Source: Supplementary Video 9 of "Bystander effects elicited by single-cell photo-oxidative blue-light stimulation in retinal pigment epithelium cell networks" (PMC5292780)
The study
The authors grow ARPE-19 cells (an immortalized human retinal pigment epithelium line) as connected monolayers, stress one cell with a 488 nm laser spot aimed at its mitochondria, and follow that cell and its neighbours by live imaging.

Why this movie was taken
It belongs to the long-term cell survival experiments. One cell was stimulated at 1 Hz for 10 min (20 ms pulses, 10% laser power), and imaging continued for about 20 h at 3-min intervals, with a spinning disk confocal and a ×40 lens. By its citation in the text this is a stimulated culture; no gap junction blocker is mentioned. There is one panel, in red, with a clock at top right and no visible scale bar. Red is probably TO-PRO3, a cell death dye that enters cells with compromised membranes and shows nuclear condensation; the file does not name the channel, and TMRM (mitochondrial membrane potential) was also used in these experiments. The stimulated cell is not marked.

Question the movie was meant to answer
Does the red signal change in the cells of the monolayer after one cell is stimulated, and if so when, where and in which cells?

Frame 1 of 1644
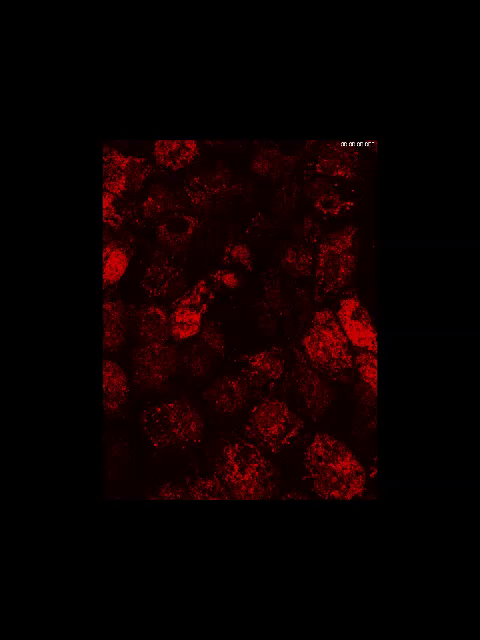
ARPE-19 cells sit here in a connected monolayer, each with a mitochondrial network around its nucleus. RPE cells depend on these mitochondria for energy. Connexin gap junctions link neighbours, so ions and small messengers such as Ca2+ and IP3 can pass between them. Blue light absorbed by mitochondrial flavins and porphyrins is known to generate reactive oxygen species, which can depolarize mitochondria and trigger death. The experiment stresses one cell this way and asks whether its fate stays private or is shared, either as spreading damage or as a load that coupled neighbours help to buffer.

At the clock's zero, most cells carry a grainy signal. One in the upper part of the layer shows it as a ring around a dark nucleus, but in many others the grain runs across the whole cell, probably because the focal plane passes beside the nucleus. TO-PRO3 in dying cells should instead fill the nucleus evenly, so this pattern fits polarized mitochondria loaded with TMRM better, or weak nonspecific dye uptake. A few compact, nearly uniform bright bodies could be rounded, stressed or already dying cells. A roughly cell-sized gap at the centre carries almost no signal. It could be the stimulated cell, since targeted cells in the study's shorter movies lose their mitochondrial signal within minutes, but it could equally be weakly loaded or out of focus, and nothing marks it.

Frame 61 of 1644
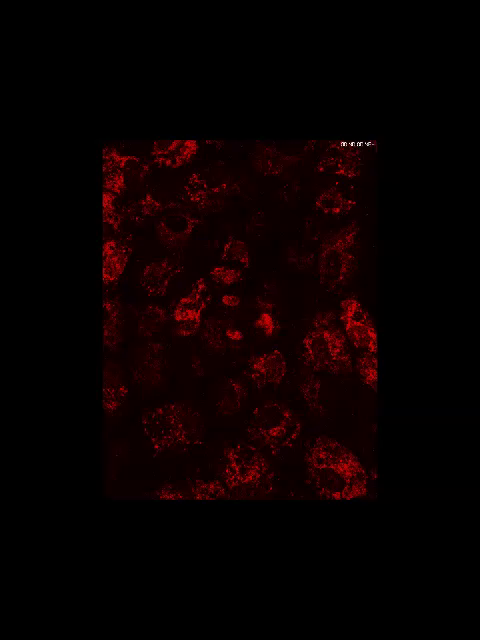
Cells or nuclei in the centre of the layer are probably dying in steps. In the central gap where almost no signal was present, one compact oval body appears by about 6 min on the clock, a second by about 14 min, and a third by about 26 to 34 min. The first is about half a cell long, close to nuclear size, and the other two are smaller; all stay in place. That fits TO-PRO3 passing through a failed membrane and binding DNA in a condensed nucleus, and it weakens my earlier preference for TMRM. The first body peaks early, then becomes irregular and dimmer, perhaps as the nucleus collapses.

The three lie within about one cell width of each other, closer than neighbouring nuclei usually sit. They could be small dying neighbours hit in turn, parts of one cell, or bodies moving into focus, so damage spreading from the stimulated cell is only one reading.

Most surrounding cells keep their granular cytoplasmic signal. It dims in several, and nuclei become clearer dark gaps, so these cells still exclude the dye from their nuclei. A slow focus shift, bleaching or mild mitochondrial depolarization could explain the dimming.

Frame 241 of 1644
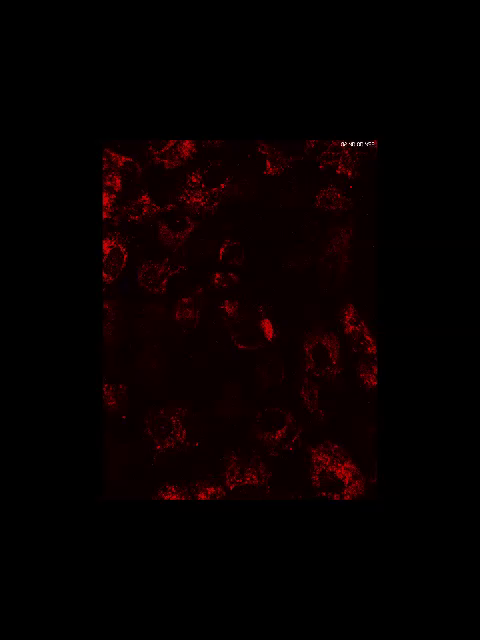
Over these two hours the bodies at the centre reorganize, and several cells around them lose their cytoplasmic signal. Between 1:00 and 1:20 the lower compact body splits, then gives way to a thin arc, while the upper one turns faint and ragged. The body on the other side condenses into a dense oval that persists to 2:40. Arc and bodies now border one dark, roughly cell-sized space, so my reading of separate dying nuclei looks less secure: they could belong to one swelling or vacuolating cell, or to remnants pressed aside by a neighbour. Only the persistent oval still fits a condensed, dye-filled nucleus well.

The cell just below this site fades almost completely without its nucleus filling, as do others nearby, whereas many distant cells keep their granular signal. Uniform bleaching would not explain that. If the dye is TMRM, these cells could be depolarizing, perhaps through shared stress. A slow drift or tilt of the focal plane would also dim cells unequally, and nuclei keep opening as dark gaps, as they would if the plane were moving through the cells. Some fading cells lie farther away, so spread from the centre is unproven.

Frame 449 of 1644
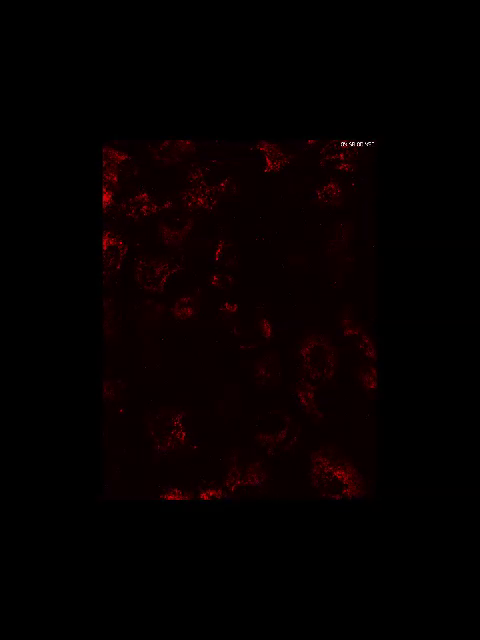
The bodies at the centre fade together with the rest of the layer, with no sign that death is spreading. Between 2:40 and about 4:12 the persistent oval dims and shrinks into a ragged, grainy sliver, while the thin arc breaks into faint fragments. A condensed, TO-PRO3-filled nucleus would usually stay bright, so the last body I read that way is now doubtful too. Because distant cells dim over the same period, bleaching or a shift out of focus is as likely as DNA breakdown or dwindling mitochondrial remnants.

The cell just below the site, which had nearly faded out, regains a faint, blurred patch from about 4:12 to 4:58. If the dye is TMRM, some of its mitochondria may be repolarizing, which would make the earlier fading stress rather than death, although the patch is too faint to show a network.

Elsewhere the granular signal declines slowly, including far from the centre, so bleaching, dye loss or focus drift probably contributes. Many cells keep their perinuclear networks, and no new nucleus clearly fills with dye.

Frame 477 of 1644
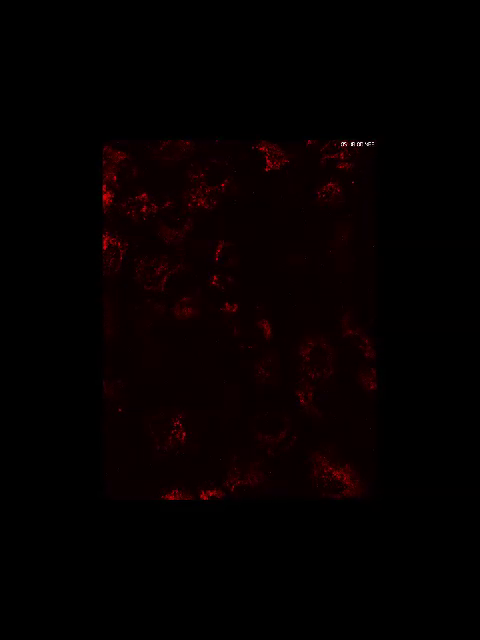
The monolayer is holding steady: over these 20 minutes, from about 4:58 to 5:18 on the clock, no cell rounds up, disappears or fills its nucleus with dye. Five hours after the start, the early disturbance at the centre has not become a visible wave of death, although a neighbour could be injured without yet having a leaky membrane.

Granules shift slightly within the perinuclear networks, as mitochondria do in living cells, while the large ring-shaped cell beside the central site keeps its dark nucleus. If the dye is TMRM, these cells are maintaining their membrane potential.

At the central site, the grainy sliver persists with little change while the last fragments of the arc stay faint. The cell below keeps its weak, scattered granules but does not brighten further, so the repolarization I suggested is partial at best and remains a guess.

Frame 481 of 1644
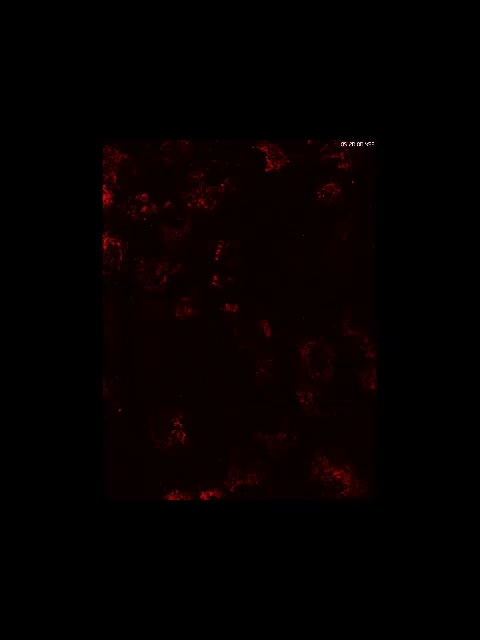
The monolayer does not visibly change over these two minutes, from about 5:18 to 5:20 on the clock. No cell rounds up, detaches or fills its nucleus with dye. The interval is shorter than the stated 3-min sampling, so it holds about one new time point at most.

The cells keep their perinuclear granular networks in the same places, and the large ring-shaped cell still has a dark nucleus. The slightly weaker, blockier signal in several faint cells appears across the layer at once, which fits image compression better than many cells depolarizing together.

At the central site, the grainy sliver and the weak granules in the cell below remain. The arc's last fragments are barely detectable, but they were already near background, so their loss is not clear evidence of further breakdown. This steadiness fits survival of the surrounding cells so far, but is too brief to exclude slow, delayed injury.

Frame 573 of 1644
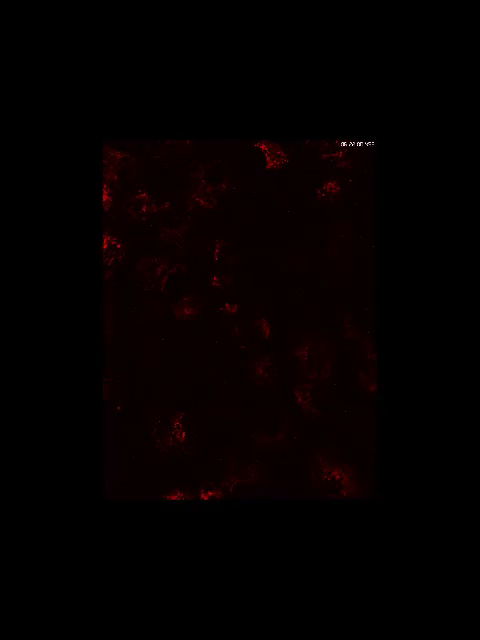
The monolayer slowly loses signal over this hour, from about 5:20 to 6:22, without any visible new death: no cell rounds up, detaches or fills its nucleus with dye. The fading is gradual and unequal. The large ring-shaped cell and its outer neighbours weaken most on that side, and a granular cell in the upper layer thins out, while the bright cell at the top edge changes little. In the lower corner, one cell's signal shrinks toward a bright core. If the dye is TMRM, these cells may be partly depolarizing or drawing mitochondria inward, but bleaching, dye loss or focus drift could also contribute.

At the central site the grainy sliver persists, and the cell below keeps a somewhat clearer patch while most others dim. This modestly supports the partial recovery I suggested. Because fading is not graded outward from this site, it gives little evidence for damage passing from cell to cell.

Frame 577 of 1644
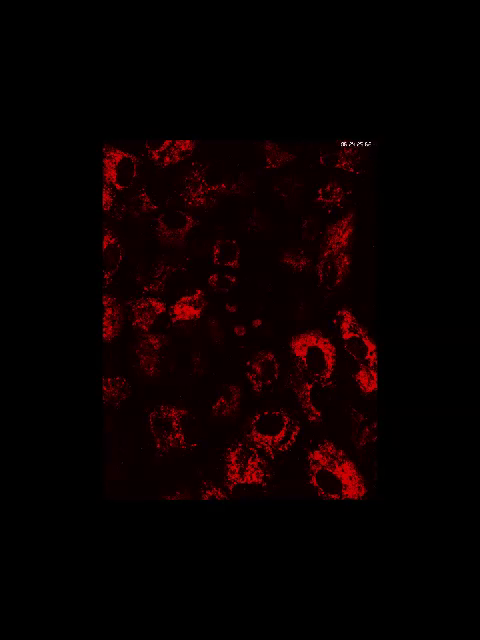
The monolayer proves to be largely intact at about 6:24: within roughly two minutes, cells that had nearly vanished show dense granular networks around dark, oval nuclei that still exclude the dye. Mitochondria would not regain signal this fast and in step across so many cells, so the focal plane was most likely reset. The formerly bright cell at the top edge dims while others brighten, which also favours refocusing over fresh dye or a simple gain change.

The slow fading I read as possible depolarization, and the cell below the centre "recovering," therefore probably reflected focus drift. That cell now has a clear granular ring around its nucleus, so it looks alive.

At the central site, three small compact bodies are visible again, close to where they first appeared, so their apparent breakup was probably also partly focus. They could be condensed nuclei or cell remnants. Either way, visible damage remains confined there, with intact-looking neighbours.

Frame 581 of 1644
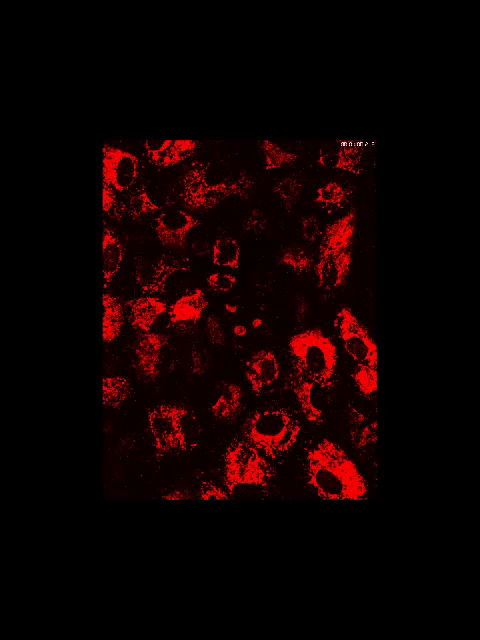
The monolayer shows no biological change here: granular networks, dark nuclei and the three small central bodies brighten together, roughly 1.6- to 2-fold, in exactly the same places. Mitochondria repolarizing, or nuclei taking up dye, would not rise so evenly in both healthy-looking cells and remnants, so the exposure or gain was probably raised.

The clock has dropped from about 6:24 to near zero, so a new recording has begun. The last frame of the first recording already showed this same plane and the same mitochondrial pattern. The match between the two is about as close as between frames some 10 min apart within the new recording, so the field is the same and the gap was probably only minutes.

Most cells around the centre therefore still hold dense perinuclear networks and exclude dye from their nuclei about six and a half hours after the start, which fits survival well beyond the stimulus. The compact bodies may be condensed nuclei or remnants, but brightness can't be compared across this restart.

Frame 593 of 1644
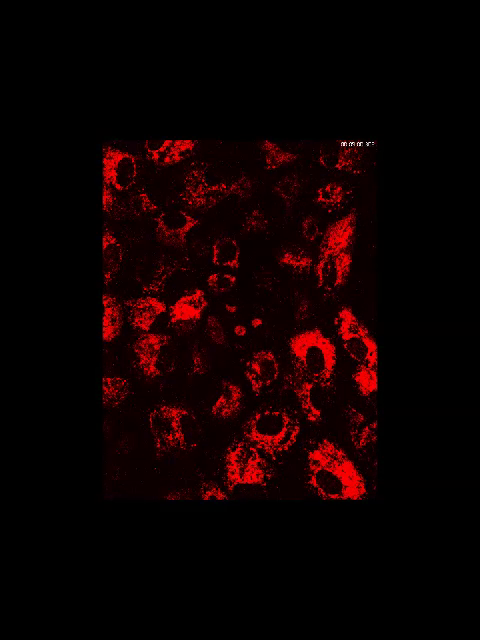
The layer stays alive-looking over these eight minutes, about 1 to 9 min on the restarted clock: cells around the central site keep their perinuclear networks and dark nuclei, and none rounds up or takes dye into its nucleus.

The three central bodies hold their positions, and only the uppermost weakens slightly. Stable, compact bodies from the start of this segment suggest remnants of earlier damage rather than deaths now in progress, though whether they are condensed nuclei or cell fragments is still open.

In the upper layer, a sparsely granular cell loses signal, mostly near the end of the interval, and its neighbours thin a little. If the dye is TMRM, mild depolarization is possible. However, at about the same time a small ring-shaped cell on the opposite side and a faint oval cell beside the bodies become clearer, so a slight focus or tilt shift is likelier. The loss is not graded outward from the bodies, so it gives no evidence of spreading damage.

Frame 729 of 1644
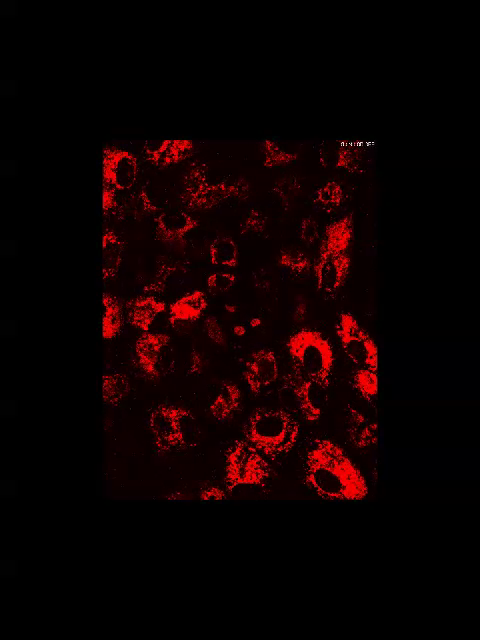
The monolayer stays intact over these 90 minutes or so, from about 0:09 to 1:41 on the restarted clock. Cells around the central site keep their perinuclear networks and dark nuclei, and none clearly rounds up, detaches or fills its nucleus with dye. If the dye is TMRM, sustained granular signal means most of these mitochondria are holding their membrane potential, including in the large ring-shaped cell and the cell just below the bodies.

The three compact bodies neither multiply nor break up. Two change little, while the uppermost dims by about a third, more than the layer as a whole. This strengthens the view that they are remnants of finished damage, slowly degrading or losing dye, though it cannot tell condensed nuclei from cell fragments.

The elongated cell beyond the ring-shaped one slowly draws the labelled tip of its cytoplasm toward its nucleus, which barely moves. That fits ordinary remodelling or mitochondrial repositioning in a living cell. The weakest cells dim a little, but not outward from the bodies, so this again gives no sign of spreading injury.

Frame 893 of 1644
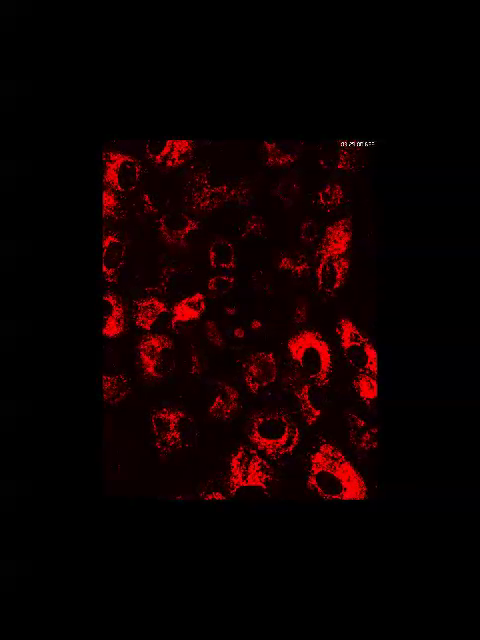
The surrounding cells stay alive-looking and slowly remodel over this interval of nearly two hours (about 1:41 to 3:29 on the restarted clock), with no new death visible. Several cells on one flank creep a fraction of a cell width toward the centre, and one at that edge gradually shows more of its network around a dark nucleus. Cells elsewhere shift less or differently, so stage drift alone does not explain this. Neighbours easing toward a damaged site is possible, but the dark area around the bodies has not closed.

The big cell in the lower corner narrows the labelled end farthest from its nucleus, while the ring-shaped cells keep dense networks. If the dye is TMRM, mitochondria are being repositioned while largely holding their membrane potential.

The three central bodies stay separate and dim modestly. Dye loss, bleaching or slow breakdown of remnants could explain that. Nearby nuclei still show no clear dye uptake, so damage remains local.

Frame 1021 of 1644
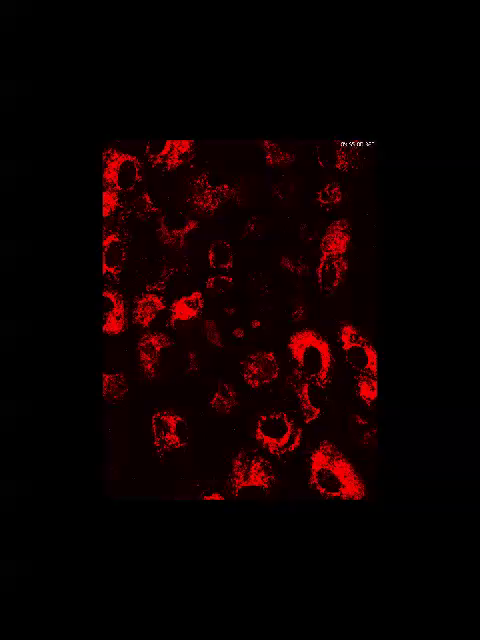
The layer keeps its cells over these 86 minutes or so (about 3:29 to 4:55 on the restarted clock), but its weakest members slowly lose signal. A faint cell near the outer edge, beyond the ring-shaped cells, fades to a few scattered patches, mostly after about 4:13, and several dim cells in the upper layer thin out. None fills its nucleus with dye. If the dye is TMRM, cells that began with little signal may be depolarizing, though bleaching or slight defocus would also erase them first. Many of these cells lie far from the central bodies, so the pattern still does not point to spreading injury.

Brighter cells remodel instead. A ringed cell in the lower layer loses its scattered outer granules while the dense network around its dark nucleus remains, which fits mitochondria drawing inward. The cell just below the central site keeps its weak granules, including some over its nucleus, without uniform nuclear filling.

The three bodies persist, the uppermost now faintest, consistent with inert remnants.

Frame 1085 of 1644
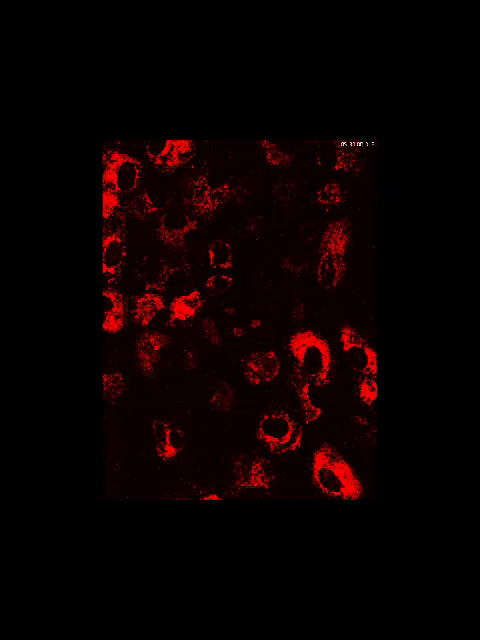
The monolayer keeps its cells over about 43 minutes (4:55 to roughly 5:38 on the restarted clock) while a few in the lower layer gather or lose their mitochondrial signal. The clearest is the cell with two dark oval spaces, perhaps a binucleate cell or two closely apposed cells. Its outer granules thin steadily, leaving a band between the ovals and a dense cluster at one end. If the dye is TMRM, its mitochondria are probably clustering, or the peripheral ones are depolarizing. Neither oval fills with dye, so this is not visible membrane failure.

A neighbour between this cell and the central site fades, mostly late, and the cell at the lower edge shrinks to a bright core. Meanwhile, a small ring-shaped cell above the site shows a more complete ring, so a slight tilt or focus shift may contribute. The brightest ringed cells still hold dense networks, and the three central bodies only dim modestly, giving no evidence of spreading death.

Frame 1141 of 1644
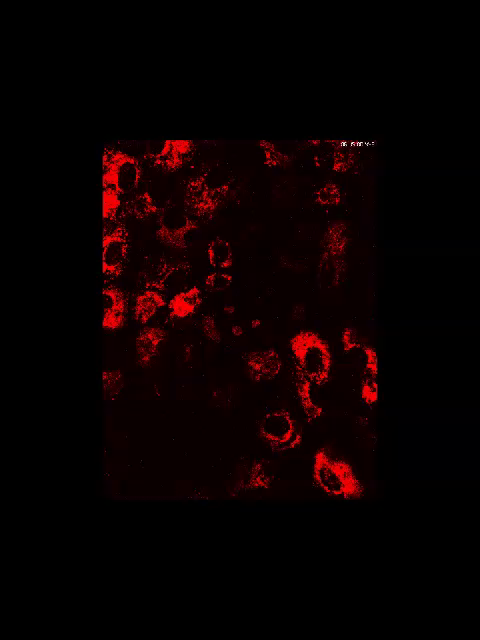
One cell of the lower layer, the one with two dark oval spaces, now collapses, the clearest single-cell loss in this segment. It narrows around its dense cluster by about 5:51 on the restarted clock, draws into a compact rounded body roughly 6 min later, shifted toward the central site, then shrinks to specks by 6:09 and a trace by 6:15. The mitochondrial gathering I had treated as possible remodelling was therefore probably an early stage of this collapse.

Contraction followed by signal loss fits a dying cell that detaches, with its mitochondria depolarizing if the dye is TMRM. Mitotic rounding out of the focal plane is less likely but not excluded. No lasting dye-filled nucleus appears, so membrane failure remains unproven.

The bright core at the lower edge disappears around the same time, perhaps by leaving the field. The faint neighbour toward the centre and the elongated pair beyond the ring-shaped cells fade too. The three central bodies persist and the cell beside them keeps its granules, so this loss does not trace a contiguous spread.

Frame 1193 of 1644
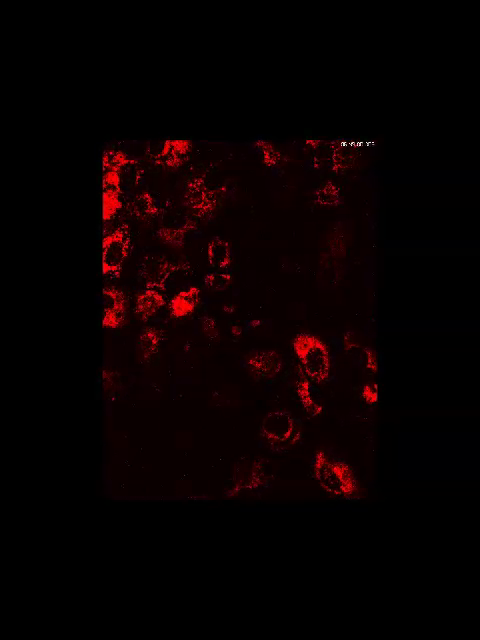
The layer keeps losing mitochondrial signal over these 34 minutes or so (6:15 to about 6:49 on the restarted clock), but no further cell visibly collapses. The site of the cell lost earlier stays empty, with no returning cell or daughter pair, which modestly favours death and detachment over mitotic rounding.

The faint pair on the outer flank above the large ring-shaped cell fades steadily almost to background. The lower ringed cell and the cell just below the central site thin more slowly, and their nuclei do not fill with dye. In the upper corner, a cell that enclosed a dark nucleus loses much of that rim, mostly late. If the dye is TMRM, these cells are probably depolarizing or redistributing mitochondria, though bleaching or slight defocus could add to the loss. The brightest perinuclear networks persist.

The three central bodies shrink slightly and dim. Small ringed cells near them change little while distant ones fade, so the decline still does not trace outward spread.

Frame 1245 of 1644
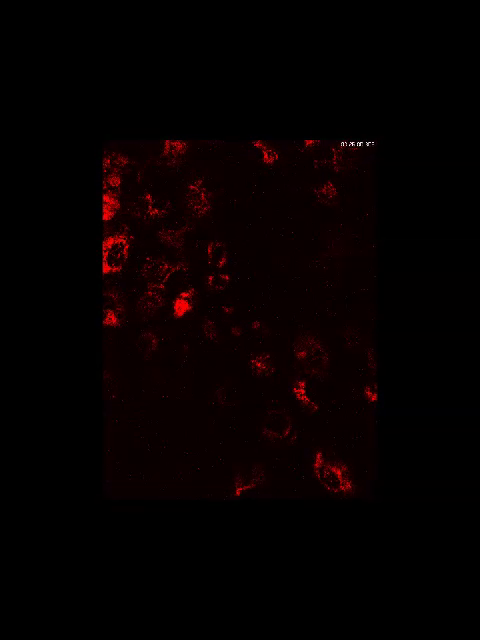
The large ring-shaped cell, steady for hours, now loses its dense mitochondrial network. It dims slightly by about 7:08 (hour digit blurred, but minutes run on from 6:55), then drops sharply by about 7:14. A weak, diffuse signal remains over its whole area, including the formerly dark nucleus, with one brighter patch at its old dense pole. If the dye is TMRM, its mitochondria have probably depolarized and released dye into the cytosol and nucleus. The cell keeps its outline, and this faint haze is not the bright, condensed nucleus expected from TO-PRO3 in a dying cell, so death is unproven.

The elongated cell touching it keeps its granules, arguing against an immediate hit to its neighbour. Elsewhere signal falls more gradually: two cells on the far side of the central site fade, a very bright one there shrinks to a dense core, and the lower ringed cell thins. Bleaching or defocus may explain part of this slower decline, but not the abrupt single-cell loss. The central bodies persist, dimmer.

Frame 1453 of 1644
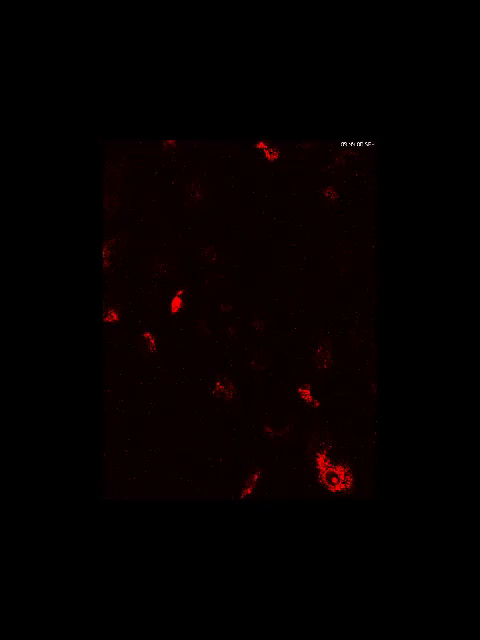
The monolayer diverges cell by cell between about 7:26 and 9:44 on the restarted clock: many cells lose mitochondrial signal while others keep or regain it. The clearest single event is in the cell just below the central site. At about 7:57 its granules gather within some 2 to 4 min into a bright crescent around the nucleus, with a lobe reaching sideways. The network then breaks up, leaving only haze by 8:25 and a small, faint round body in its place. This cell probably died, its mitochondria clustering before they depolarized, if the dye is TMRM, although its nucleus never lights up strongly.

The flank beyond the small ringed cells dims most sharply between 7:48 and 8:12, and those ringed cells break into faint granules. The lower corner cell instead brightens around its dark nucleus, where one spot appears by 8:58, perhaps a nucleolus or overlying mitochondria but not whole-nucleus filling. A faint cell in the lower layer gains granules. Bleaching alone would not do this, though partial brightening around 9:20 and redimming in many cells suggest focus or gain shifts too.

Granules return as a small oval at one side of the large ring-shaped cell's site, so its earlier loss may have been partial, unless a neighbour moved in. The central bodies fade nearly away along with the networks, with no outward order of loss.

